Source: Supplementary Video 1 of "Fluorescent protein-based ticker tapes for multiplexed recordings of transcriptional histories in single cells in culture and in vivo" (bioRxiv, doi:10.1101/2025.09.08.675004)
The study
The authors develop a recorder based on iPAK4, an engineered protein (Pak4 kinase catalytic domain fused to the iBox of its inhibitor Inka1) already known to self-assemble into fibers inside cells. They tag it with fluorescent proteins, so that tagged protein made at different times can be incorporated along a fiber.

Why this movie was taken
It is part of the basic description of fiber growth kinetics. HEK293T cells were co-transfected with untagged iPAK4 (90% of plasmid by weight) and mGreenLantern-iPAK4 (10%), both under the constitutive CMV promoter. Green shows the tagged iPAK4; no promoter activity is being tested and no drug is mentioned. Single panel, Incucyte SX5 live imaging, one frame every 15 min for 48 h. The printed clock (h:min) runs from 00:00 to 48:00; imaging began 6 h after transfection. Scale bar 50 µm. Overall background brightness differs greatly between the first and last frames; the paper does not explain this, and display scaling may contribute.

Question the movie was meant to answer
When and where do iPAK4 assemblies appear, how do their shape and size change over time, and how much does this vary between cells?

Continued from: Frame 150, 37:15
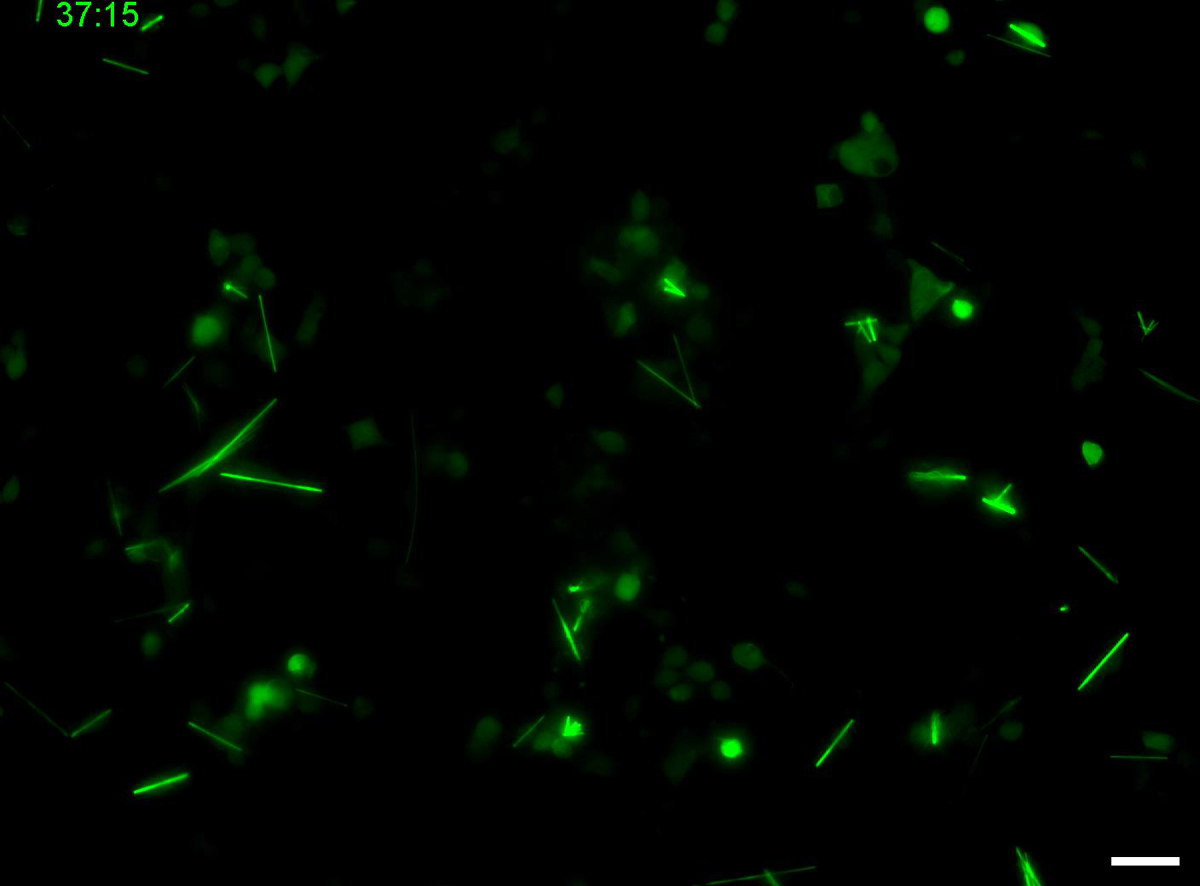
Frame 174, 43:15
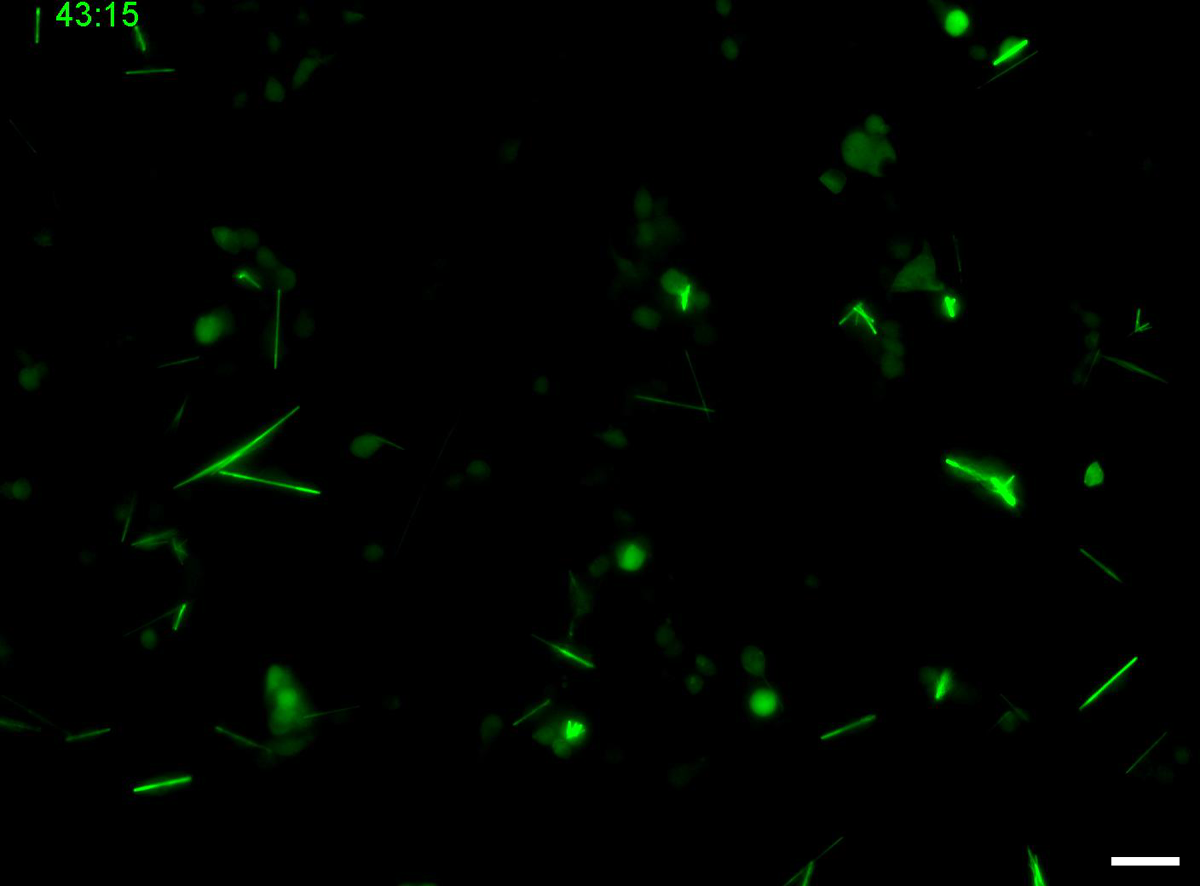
Late nucleation is still occurring, but the established fibers are now mainly being moved by their cells. A bright, rounded cell at right, beside a triangular diffuse cell, was smooth at 38:30, turned angular by 39:15 and held short rods by 40:15. A diffuse left-center cell, smooth at 43:00, has a thin rod protruding well beyond its body at 43:15, so tens of micrometres can form within one 15-minute interval. Two other bright cells, at lower center, remain smooth after 49 h of transfection, so high soluble signal still does not predict when assembly starts.

Elongation has essentially stopped in the long left-center rods (still near 111 and 77 µm) and the lower-right rod (about 55 µm). Subunit supply may be falling, though thickening cannot be excluded.

The feathery right-side cell contracted into a spiky tuft at 39:15, then stretched out against its fibrous neighbor by 43:15. Its fibers probably tilted and reoriented rather than dissolving and regrowing, so projected length can mislead. The bowed strand was straight again by 38:15 while still about 115 µm long, consistent with an elastic fiber that a cell had bent. Its later fading need not be dissolution, because the display now cuts off dim signal.

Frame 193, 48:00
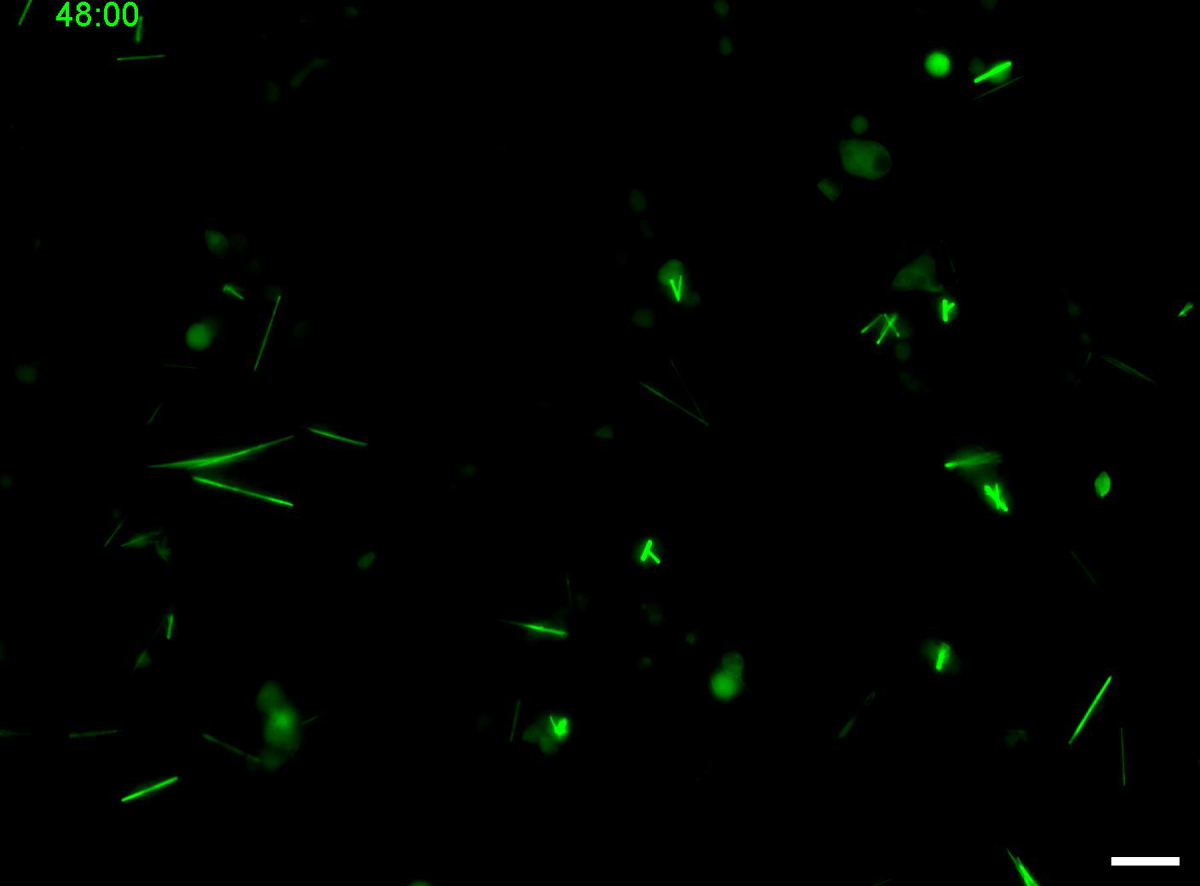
Nucleation continues to the end of the recording, 54 h after transfection, and remains abrupt. One of the two bright cells at lower center stayed smooth through 45:15, held two short joined rods at 45:30 and a compact Y of stubby rods by 46:30, with much of its haze gone. A few nuclei probably drained its long-stored soluble pool. The left-center cell from which a rod had just emerged was reduced to a single rod of about 35-40 µm by 44:15, its haze fading over the next two hours as the rod gained only a few more micrometres. The other bright lower-center cell is still smooth, so the wait before nucleation can outlast the whole recording even where soluble protein is abundant.

Established fibers keep their length: the left-center rods remain near 110 and 77 µm, although the longer one now bows, probably under cellular force. The fibrous right-side neighbors have drawn apart, carrying their fibers with them. A 42 µm rod at lower right swung steeply by 47:15 and almost vanished by 48:00; it probably tilted or left focus with its cell, since dissolution would not explain the turning.

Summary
HEK293T cells translate iPAK4, hold it as a soluble pool and then convert it abruptly into stiff fibers. At 00:00 no fiber was recognizable. By 07:15 more than twenty cells held diffuse mGreenLantern-iPAK4. The earliest clear fiber followed here was absent at 08:45 and already about 33 µm long at 09:00, 15 h after transfection. Nucleation then spread cell by cell until at least 45:30. In many cells a rod gained 20-40 µm within 15 to 60 minutes while the haze faded, then lengthened by only about 1 µm per hour or less. Depletion of a supersaturated pool followed by supply-limited elongation probably explains this burst and slow phase. Some fibers broke the pattern: the left-center rods grew for more than ten hours to about 111 and 77 µm, and a thin fiber in a dim cell lengthened from about 30 µm at 30:00 to 115 µm at 37:15. Late in the movie, cells mostly moved, rotated or bent established fibers, and some bright cells never visibly assembled any.

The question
The movie answers partly. Timing and variability are clear: fibers are absent or unrecognizable at 00:00 and 07:15, numerous by 25:15 and still forming between 37:15 and 48:00. Onset differs by more than 36 h between cells. Fibers appear within expressing cells. Most cannot be placed relative to the nucleus, but one at lower left arose in a thin process outside the cell body, which fits the cytoplasmic crystals reported for Pak4 with Inka1 [PMC4674680]. Shapes include single rods, V-shaped pairs, parallel bundles and stubby clusters, and most lengths are roughly 10-115 µm. Early extension is fast, then usually slow or flat. Width and mass growth remain uncertain because of blur, saturation and changing display contrast; tilt, overlap and focus loss also distort projected length. Untagged protein is invisible.

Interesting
Soluble signal predicts nucleation poorly: some very bright cells stayed smooth while dim cells made fibers by 13:15. Nucleation may be stochastic, or the unseen untagged share may differ. The mismatch is clear, its cause uncertain. Labelling both forms in separate channels and measuring waiting times at matched total concentration would test this.

Fiber number and length seem to trade off: the bright lower-center cell made a compact Y by 46:30, whereas one dim cell put its protein into a single 115 µm fiber. Higher supersaturation may seed more nuclei that share one pool. I am moderately confident in the pattern, less in the cause. Inducible expression at graded rates with 3D fiber counts would test it.

Cells exert force on fibers, and perhaps the reverse: rods swung, a thin strand bowed at 37:15 and was straight by 38:15, and bright cells turned angular around nucleation. In other work iPAK4 fibers visibly distorted HEK cells [PMC13102694]. One bright cell holding a stubby rod shrank away by 35:45, but a smooth one also vanished at 25:00, so these losses cannot be blamed on fibers. Movement is clear; active force is probable. Membrane and actin imaging with myosin inhibition, plus viability markers, would test the force and its cost to cells.

